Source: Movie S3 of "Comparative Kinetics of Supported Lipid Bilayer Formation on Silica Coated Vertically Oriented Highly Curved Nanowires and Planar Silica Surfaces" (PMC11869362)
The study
A cell-free system. The authors let lipid vesicles (POPC, mean diameter about 118 nm) adsorb from flow onto vertical silicon nanowires coated with 10 nm silica (radius of curvature about 60 nm), or onto flat silica glass, and compare how a supported lipid bilayer forms on each.

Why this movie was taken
It is the nanowire recording; flat glass was filmed separately. A vesicle suspension is added continuously in a microfluidic channel. About 1% of the vesicles carry 1% of a Cy5-labelled lipid; the rest are unlabelled. Single-panel greyscale epifluorescence, focused on the nanowire tips, seen from above; the nanowires stand in a hexagonal array. They guide light, so dye at a nanowire's surface shows as a bright spot at its tip; dye on the floor between nanowires is hardly detected. Dyes can photobleach. Scale bar 10 µm. No clock is printed and the frame interval for this movie is not stated; some frames are repeated.

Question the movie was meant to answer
How does the fluorescence of the nanowires change over time and across the field while vesicles are being added?

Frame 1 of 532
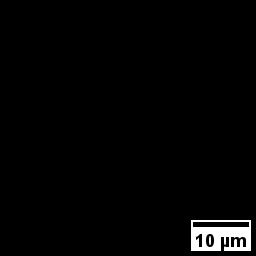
The system is a minimal membrane assembling on a solid support. POPC vesicles about 118 nm across flow past upright silicon nanowires whose 10 nm silica coat attracts the lipid headgroups. On flat silica in other work, vesicles adsorb intact, deform, and rupture once adhesion outweighs the cost of bending and tension, often only after reaching a critical coverage; the exposed edges of bilayer patches then help rupture neighbouring vesicles. A nanowire with a radius of about 60 nm is curved much like the vesicles themselves, so adhesion, rupture and patch spreading could all be altered, and the experiment tests how.

Only about 1% of vesicles carry Cy5-lipid, so each labelled arrival should act as a tracer: a confined spot at one tip while the vesicle stays intact, and probably a change in signal as its lipids spread along the wire after rupture.

At this moment no nanowire carries detectable Cy5: the whole array is dark, with not even the hexagonal lattice visible. The wires are therefore probably still free of labelled lipid, before or just at vesicle arrival. Darkness cannot prove bare silica, because unlabelled vesicles are invisible and faint signal may fall below the display range.

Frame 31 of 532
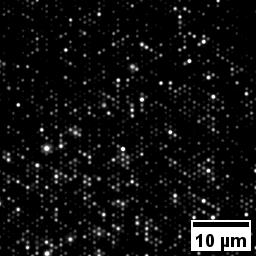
Labelled vesicles have begun reaching the silica and are held one wire at a time. A few isolated tips light first, with new ones joining in each image. Then, between two successive images, hundreds of wires gain Cy5 together and the total signal rises about twentyfold. Delivery before and after is only gradual, so this jump is more likely a gap in the recording or a changed display than a sudden burst of landings. By now about half the wires carry detectable label, with dark wires between them.

The clearest clue is that each deposit stays put. A wire that lights abruptly loses signal over the next images, by about a third within eight images in one case, while the wires beside it hardly change. Bleaching would do this, as would lipid spreading down the shaft onto the poorly detected floor after rupture; abrupt detachment should be rarer, because sudden losses are few. Some bright tips do sit in clusters, but separate landings, or one large vesicle lying across several wires, explain those without a connecting membrane. One tip has a broad halo, probably a large or heavily labelled vesicle, whose glare also lifts its neighbours.

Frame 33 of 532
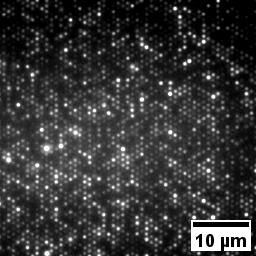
Labelled vesicles keep landing on individual wires, while a separate, much broader source of Cy5 light appears over the array. Between two successive images a haze rises across the middle and left, the spaces between wires brighten too, and many previously dark tips become visible, most strongly within the haze.

Bilayer spreading is a poor explanation: dye on the floor is hardly detected, lipid diffusion would need minutes to cross tens of micrometres, and the established bright tips have not emptied to supply it. More likely a large labelled vesicle, aggregate or denser plug of suspension is above the focal plane, its light partly coupling into the wires; a change in illumination or skipped time is also possible. The newly visible tips therefore cannot yet be counted as membrane-coated.

True adsorption is better shown by discrete tips that brighten sharply beside steady neighbours. Where one bright tip dims while its neighbour brightens, a fading deposit and a separate landing are enough to explain the pair.

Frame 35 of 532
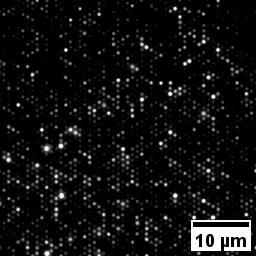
The broad Cy5 source has left or gone out, and the wires keep only the lipid actually bound to them. The haze vanishes within one image and most of the tips it revealed fade again, while the established bright tips stay in place. This supports light from something passing in the suspension, or a brief change in illumination, over bilayer spreading: membrane-bound lipid could not disappear from tens of micrometres so fast, and bleaching would have dimmed the bright tips too.

Delivery continues. An intense, haloed spot appears among the lower-left wires and persists, probably a large or heavily labelled vesicle or aggregate; whether it supplied the haze cannot be told. Other wires gain distinct new signal one at a time. In the left-centre cluster, the dominant tip dims while its neighbour brightens. With landings this frequent, a separate arrival beside a fading deposit is the simpler reading, and lipid exchange through bilayer is not needed.

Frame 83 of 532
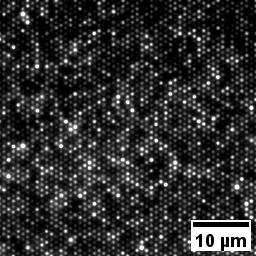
Labelled vesicles now reach most of the array, largely by landing on wire after wire. About 20 wires per image jump sharply in brightness, and nearly 1,900 jumps of all sizes occur over the interval among about 2,300 wires. The wires lit well above background rise from about a third to nearly four fifths. Direct delivery can therefore account for most of the filling-in, without lipid passing between wires. Several brief hazes interrupt the rise and clear within an image or two.

The deposits behave as separate stores. After a wire lights, its extra signal falls by about half over some 40 images, but on average its neighbours gain no more than distant wires do. The lost signal is therefore probably bleached, or carried by lipid down to the poorly detected floor, rather than shared. The intense haloed spot among the lower-left wires fades in this way. The bright wire below it is a possible exception: it dims as a patch of moderate wires builds beside it. A large vesicle rupturing across several wires would do this, although repeated landings could too.

Small groups of wires remain dark, and the upper right lags; these may be bare, or hold only unlabelled vesicles.

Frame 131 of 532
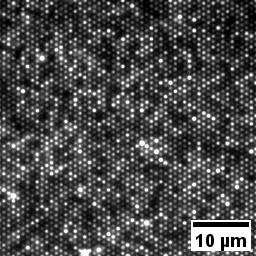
Labelled lipid now reaches nearly every wire, because vesicles are still landing at about their highest rate so far: roughly 20 wires per image jump sharply, spread over the whole field. Dark groups shrink as wires inside them light, and the lagging upper right partly fills in. Dim background between wires rises too, so the faintest tips may partly carry stray light or signal from vesicles on the floor, but their lasting gain points to bound lipid.

One delivery can be followed through. An intense, haloed spot lands beside an existing deposit among the left wires, and together with wires lighting next to it forms a short row of bright tips, which then fades. The wires just outside the row gain no more than distant wires do, so there is no sign that the row feeds them; bleaching, or loss of lipid to the poorly detected floor, would explain the fading. The row itself could be an elongated deposit, or several landings in line.

Delivery has not stopped: another bright row appears near the centre, an intense deposit settles at lower left, and a larger one appears at the bottom edge. The last two remain bright, so deposits do not all fade at the same rate. Remaining dark patches may be bare or hold only unlabelled vesicles.

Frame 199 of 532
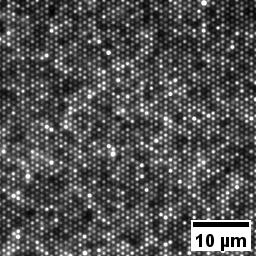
Capture of labelled vesicles is slowing, and the array's Cy5 signal is levelling off. Sharp gains on single wires become less frequent, falling by nearly half through this interval, as would be expected if adsorbed vesicles, mostly unlabelled, are occupying the silica. The wires grow more alike because concentrated deposits fade while dim wires still receive vesicles. Several dark groups have filled in, and the upper right has nearly caught up.

This evening-out need not mean that the wires share a fluid bilayer. Neighbours of a fading deposit gain no more than distant wires. The bright central row fades until it barely stands out. At lower right, what becomes a wide bright group is built by successive landings a few wires apart, each followed by slow fading. Another deposit, left of centre, loses its halo quickly and then dims slowly, perhaps as a fast rupture or partial detachment followed by bleaching.

Fading is uneven: the lower-left deposit dims but remains distinct, perhaps a larger store of lipid. Fresh bright tips near the centre and top edge show that delivery continues, while a few small dark groups persist.

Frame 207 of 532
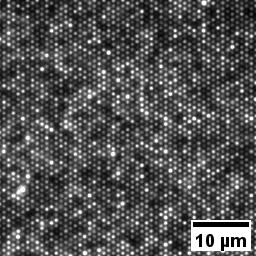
Labelled lipid is still arriving in bursts, while the pool already on the wires changes little over this short interval. A broad haze lifts wires and gaps alike, peaks, then clears. The dark groups return afterwards, so the haze did not add lasting membrane.

As it clears, an intense, haloed deposit appears abruptly across a few wires among the lower-left cluster and stays. It is too bright and extended for a single 118 nm vesicle, so it is probably an aggregate or a large labelled vesicle. An earlier haze was also followed by a haloed deposit, which hints that such bodies drift above focus before settling, though two coincidences do not prove it.

The deposit's glow shrinks slightly in the following images, perhaps as early lipid release or bleaching; no clear spread to neighbours is visible yet. Smaller deliveries light single wires. One, below and right of the deposit, flares and promptly dims, consistent with rupture and spreading or with detachment.

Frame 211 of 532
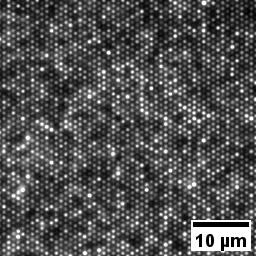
The wires keep gaining labelled lipid in discrete deliveries, while the lipid already bound hardly changes over this short interval. A haze lights wires and gaps together at lower right in a single image, then vanishes without leaving the region brighter. Its local footprint and brevity favour an out-of-focus labelled body passing in the suspension over a field-wide illumination change or membrane spreading.

No haloed deposit settles there afterwards, so the earlier hint that such bodies land is not strengthened. Two smaller arrivals do persist: a single wire above the haze brightens as it passes, and another lights beside an already bright wire near its left edge once it clears. They could be shed from the body or unrelated vesicles.

The lower-left deposit loses more of its halo and resolves into separate tips. The wires around it dim slightly rather than gain, so there is no sign of lipid passing to them. Bleaching, partial detachment, or rupture that sends lipid down to the poorly detected floor would each fit.

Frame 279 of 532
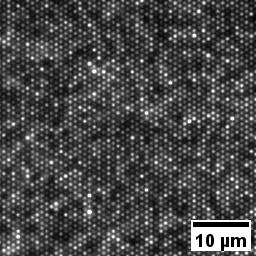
The array has stopped brightening, mainly because fewer labelled vesicles are now captured while those already bound keep fading. Sharp gains on single wires fall by nearly half through this interval, and the typical wire ends somewhat dimmer. The supported membrane need not be shrinking: the silica is probably filling with adsorbed vesicles, nearly all of them unlabelled, while bleaching removes signal. Lipid passing to the poorly detected floor could add to the loss. Two brief hazes clear without lasting gain.

Individual deposits keep turning over. The earlier lower-left deposit loses its intense core and fades to moderate tips, with no matching gain around it. A new one to its lower right loses its halo early, then lingers as a small, dimmer cluster. Another, upper left of centre, ends as a few moderate tips, one of which lit separately as a later arrival. A late arrival on a single wire near the bottom stays intense, and the wire above it remains bright throughout, perhaps because they hold more label or are resupplied.

Dark groups persist, notably near the centre. If one fluid bilayer joined these wires, such contrasts should fade, so most labelled lipid is probably still confined to the wire on which it landed.

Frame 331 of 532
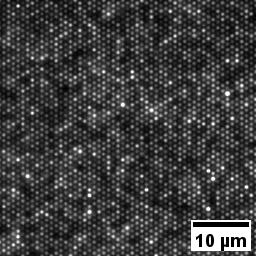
Loss of Cy5 signal now slightly outpaces delivery: labelled vesicles land ever more rarely, on about four wires per image, and the typical wire loses about a tenth of its signal. Bleaching remains the likeliest cause of the loss, so this is not evidence that membrane is being lost. Rarer capture suggests that the silica is nearly filled with adsorbed vesicles, most of them unlabelled and unseen.

Deposits differ in how long they last. The bright group upper left of centre fades to ordinary tips, while the one right of centre first brightens across several wires, then settles to moderate signal. A local rupture across those wires is possible, but separate landings that then fade are as good an explanation. By contrast, two wires in the lower left-centre stay bright throughout. Bleaching alone should dim similarly lit wires alike, so these may hold more label, or are being resupplied.

A brief haze right of centre clears without leaving its wires brighter. A bright pair then appears just below it, weakly supporting settling from the suspension, but other intense single wires light well away from it. Dark groups near the centre persist, so lipid is still held largely wire by wire.

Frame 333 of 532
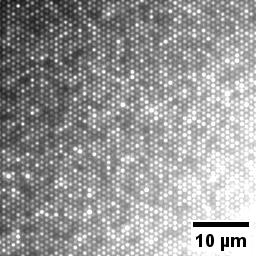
A very bright, out-of-focus Cy5 source has probably come over or just beyond the lower-right wires, while the membrane itself seems hardly changed. The array is steady at first; then, within one image, light floods in from that corner and fades toward the upper left. It is stronger and wider than any earlier haze. The gaps brighten so much that tips lose contrast, which suggests added light rather than stronger excitation of bound dye. The same bright wires and darker groups remain recognisable where the signal is not saturated, so lipid has not been redistributed. A large labelled aggregate or a concentrated plug of suspension would fit; stray light cannot be excluded.

One wire near the left edge, far from the source, lights intensely while its neighbours change little. That is probably a separate vesicle landing, though its persistence is still untested. Arrivals beneath the saturated corner cannot be judged until the glare clears.

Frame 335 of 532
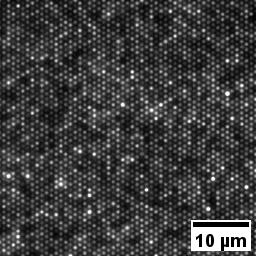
The bound lipid comes through the burst of light essentially unchanged, so the source was something in the suspension or stray light, not new membrane. The glare is gone within a single image. Wires at lower right return to ordinary dim tips with dark gaps, and small dark groups there are still dark. Bilayer-bound lipid could not clear that fast. No broad, haloed deposit is left behind, so if an aggregate caused the light, it was probably carried on by the flow. The intense wires at lower right are the ones that were intense before the glare; none of the wires there keeps a clear gain, so nothing large settled beneath it.

The bright wire near the left edge stays bright with little spread, which supports a bound vesicle that has not yet shared its lipid. Delivery continues: after the glare clears, one wire beside the bright group just right of centre brightens sharply, and another brightens near the upper left edge. The first could also be lipid passed from its neighbours, but they show no clear matching loss.

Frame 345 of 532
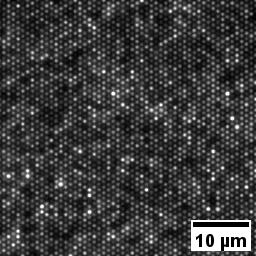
Delivery and loss of Cy5 stay roughly in balance: single wires keep gaining labelled lipid while the array as a whole and its dark groups hardly change. Several arrivals last, including one wire just above centre, one near the right edge and, latest, one at lower left. Another lights directly above an already bright wire near the left edge; that wire does not dim, so a separate vesicle explains the pair better than lipid sharing.

Other labelled lipid is retained only briefly. A wire in the lower left flares, then fades within a few images without clearly lighting its neighbours, consistent with detachment or rapid dilution after rupture. A blurred spot beside the left-edge pair appears and weakens, perhaps a vesicle slightly out of focus.

The recent bright wire just right of centre dims quickly, whereas the one near the left edge still holds its signal. Bleaching alone would not readily explain that difference, so the second probably retains an intact vesicle or poorly connected lipid.

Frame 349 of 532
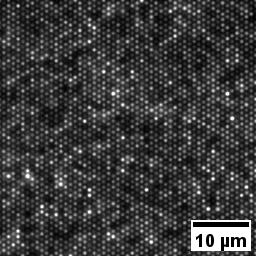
A very bright labelled body has probably been carried past the right-hand wires by the flow, leaving the bound lipid beneath it largely unchanged. Unlike the earlier rounded hazes, its light is a streak at least 20 µm long, running out of view past the right edge and present in one image only. That shape suits an aggregate moving during the exposure, though an elongated body is possible, and it argues against a field-wide illumination change. If it is motion, the flow runs along the left-right axis of the field. Afterwards the same bright wires and dark groups reappear along its path, with no haloed deposit.

Far from the streak, labelled lipid does land. One wire of the left-edge pair flares with a halo and lights a neighbour, then its glow shrinks slightly, perhaps early rupture. Several single wires light and persist, and another, near the centre, is too new to judge.

Loss can also be abrupt: the lower of two intense wires near the right edge survives the streak, then drops to ordinary brightness in one image. Its equally bright partner stays lit, and neighbours gain little, so detachment or rupture with rapid dilution fits better than bleaching.

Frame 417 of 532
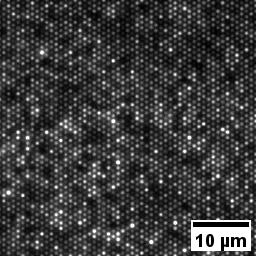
The slow decline in Cy5 bottoms out and begins to reverse, because the wires on the left start to gain labelled lipid faster. For most of the interval about four wires per image jump sharply in brightness, equally on both halves of the field. Over roughly the last third this rises modestly, mostly on the left, where new bright clusters gather toward the bottom. Faster landing there is possible, but so is early rupture that brings lipid already adsorbed closer to the wires. Brief hazes come and go without lasting effect.

Individual deposits still behave as separate stores. Above a vertical pair of intense wires in the lower left, a third wire lights within one image while the pair keeps its signal, so this is a new arrival rather than lipid shared from them; all three then fade slowly. The haloed left-edge deposit fades to ordinary tips, and the wires around it do not gain while it does, which leaves bleaching, detachment, or loss to the poorly detected floor.

Other lipid is held. One wire left of centre lights early and stays intense throughout, probably an intact vesicle or isolated patch, while a lower-left arrival persists for most of the interval before dimming. Late, isolated arrivals at upper left and near the left edge show that the surface still captures vesicles. Dark groups near the centre persist, so the wires are not yet joined by one well-mixed membrane.

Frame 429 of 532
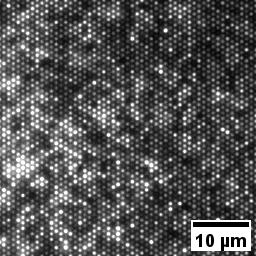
The left side of the array is probably starting to convert adsorbed vesicles into bilayer, at many small sites that multiply and merge. The rate of sharp gains rises about threefold over the previous few images, to some 17 wires per image, four fifths of them on the left. Wires that gain now tend to lie beside others that gain, so compact clusters appear: near the left edge, left of centre, and as a small group right of centre in the lower half. The intense upper-left wire gains a bright neighbour, then gives way to a group of moderate tips, consistent with release.

The gain then accelerates from image to image, rather than appearing in one step, until most wires near the left edge are bright, most intensely around an existing bright group, while the far right hardly changes. Clustered, lasting, accelerating gains fit rupture spreading from edge to edge. In other work, POPC vesicles on silicon oxide start to rupture only once a critical coverage is reached [PMC5521307], and uneven coverage or flow could bring the left there first.

A passing body or plug is a weaker explanation, since the gaps rise less than the tips and nothing fades again. Faster delivery of labelled vesicles on the left could contribute. Small dark groups survive within the bright area, as expected if conversion is still incomplete.

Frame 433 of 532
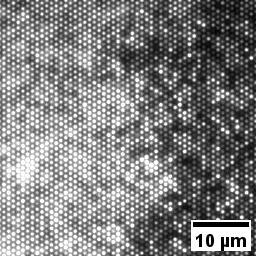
The membrane on the wires is probably crossing from separate vesicles and patches to continuous bilayer, along a front sweeping rightward. Left-hand wires stay bright, and image by image the boundary advances about 5 µm, from near the left edge to a ragged line roughly 5 µm past mid-field, swallowing the dark groups left of centre. Behind it, the mix of bright and dark tips becomes an even lattice, the spread between wires falling about threefold; ahead, wires keep their uneven pattern.

In other work on flat silica, high-energy bilayer edges rupture adsorbed vesicles, so a patch grows by consuming its neighbours, and freed lipid mixes behind the edge. That explains the evenness here: lipid that had stayed on single wires can now pass between them. The added brightness could come from lipid lying closer to the wire, where light couples better, or from floor lipid moving up, though saturation may exaggerate uniformity.

The gain persists, advances and evens tips, so it cannot be a passing plug of suspension. One bright group remains saturated near the left edge, while another grows at the front, right of centre.

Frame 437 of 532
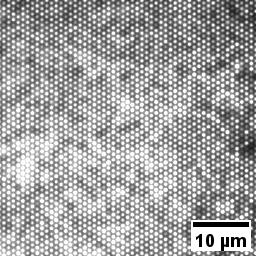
The bilayer front has now swept across almost the whole array, probably converting adsorbed vesicles and patches into continuous membrane as it passes. From just past mid-field it advances roughly 5 µm per image, with an uneven edge, and by now only small dark groups near the right edge remain. Wires ahead keep their mix of bright and dark tips until the edge arrives; within an image or two the dark ones brighten into an even lattice. That sequence supports bilayer edges rupturing neighbouring vesicles, as on flat silica in other work.

The left-hand wires do not dim as the right brightens, so the front is probably releasing lipid already stored locally, including on the poorly detected floor, rather than moving a fixed pool across. A front of fresh lipid carried by flow could also contribute. Bright groups near the left edge and centre, and a slightly dim group between wires left of centre, survive the passage, so lipid is not yet evenly mixed over several micrometres, although saturation hides small differences.

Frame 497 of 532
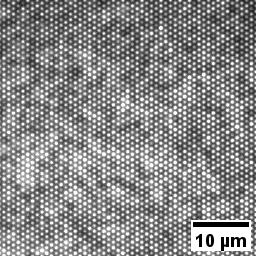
The wires are now probably sheathed in near-complete bilayer, and labelled lipid is no longer accumulating. The front finishes early: the last dark groups at the right edge fill in and stay filled, which supports lasting conversion rather than passing light. From then on the whole array dims slowly, the left-hand bright group included, while every wire stays visible. Loss across the field without new gaps fits bleaching, or dilution by unlabelled lipid, better than membrane loss.

Intense new arrivals are now scarce. One isolated tip upper right of centre is bright at the end, but it is too new to judge. In other work, intact POPC bilayers capture further POPC vesicles poorly, so covering the silica probably removes the binding sites.

The bright groups soften, yet the slightly dark patches just below centre and at upper left persist. I earlier read such unevenness as incomplete mixing; its persistence makes fixed differences in wire geometry or light coupling a serious alternative, alongside poorly connected lipid.

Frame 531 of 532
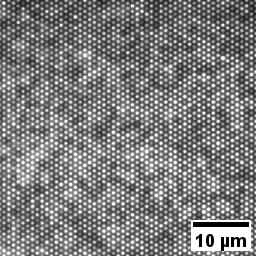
The nanowires are now probably in a steady, bilayer-covered state: labelled lipid is no longer building up, and what remains fades slowly. Every wire stays visible while the array dims slightly. The bright groups near the left edge and centre soften further, with flicker from image to image. Bleaching, with dilution by unlabelled lipid, still explains this better than membrane loss.

The isolated tip upper right of centre has returned to ordinary brightness without a lasting bright cluster around it. Other single wires stand out briefly, and two late ones, at upper left and toward the right edge, are untested. That fits weak, reversible vesicle contact with a covered surface, although rapid fusion and dilution is possible.

The dark patches just below centre and at upper left keep their places, and the left-hand group is still recognisable. Free diffusion should erase differences a few micrometres wide, so fixed wire-to-wire differences in geometry or light coupling now seem more likely for the patches, with poorly connected lipid still possible.

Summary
POPC vesicles bind silica-coated nanowires and stay largely where they land, until a moving front probably converts them into a supported bilayer. The roughly 1% carrying Cy5-lipid act as tracers. Times are frame numbers only.

No Cy5 is detectable at frame 1. Scattered wires light from about 12; a jump at 21 is probably a recording gap or display change. By 131 nearly every wire is lit, unevenly. Sharp gains on single wires, which report arrivals, run near 20 per frame (36–131), fall to about 4 (306–400), and the overall signal peaks near 200 and then drops by about a third. Deposits fade without their neighbours gaining, so there is no general sharing of lipid between wires, although a few large deposits may spread locally. Transient hazes (such as 33, 200–203, 209, 333, 347) leave no lasting broad gain.

From about 401 gains become more frequent, mostly on the left, and from 418 they cluster and accelerate. A boundary then crosses the field rightward at about 5 µm per frame (428–438), leaving wires about two and a half times brighter and much more alike. This probably marks bilayer edges rupturing stored vesicles and joining the membrane. The array then fades slowly through 531, with few intense arrivals.

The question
The movie answers this clearly in sequence and space, but only partly in rate and mechanism. Nanowire fluorescence first rises patchily, one wire at a time (12–131), levels off and declines as arrivals become rarer (199–400). A second, much larger rise starts at the left, after small clusters brighten there, and crosses to the right (418–438). Every wire ends brighter and more alike, then fades slowly.

The front's persistence excludes a passing haze. Its speed per second is unknown, because the frame interval is not stated. Saturation limits intensity comparisons, unlabelled membrane is invisible, and this movie alone cannot show an effect of curvature. Two companion recordings help. On flat silica, a front also turns a grainy layer of spots into an even one. On nanowires given labelled vesicles first and unlabelled ones afterwards, wires keep their individual pattern while dimming, until bright wires lose their signal and the pattern is erased within about ten frames. That supports lipid being held wire by wire before the front.

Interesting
1. The front crosses within about 10° of the left-right axis, the same axis as the streak at 347, which may mark the flow. Bilayer may have nucleated beyond the left edge, or flow may set where coverage becomes critical first. I am confident of the front, unsure of its cause. Reversing flow, or stopping it mid-front, would separate these.

2. Labelled arrivals fall about fivefold before the front, then rise on the left just ahead of it (401–426). Bleaching cannot explain fewer arrivals, so the silica is probably filling with mostly unlabelled vesicles; the late rise may be early rupture rather than new landings. I am fairly sure of the counts, less sure of the cause. Measuring total lipid mass on matched silica would test this.

3. The wires' pattern after the front is stable (440–530) but bears almost no relation to the pattern just before it (415). The earlier bright and dark groups therefore mainly reflected where labelled lipid sat, while the weaker patches left afterwards probably reflect fixed wire geometry or light coupling, or poorly connected membrane. Saturation makes the wire-by-wire comparison approximate. Electron microscopy of the same wires, a uniform dye reference, and photobleaching recovery before and after the front would test this.

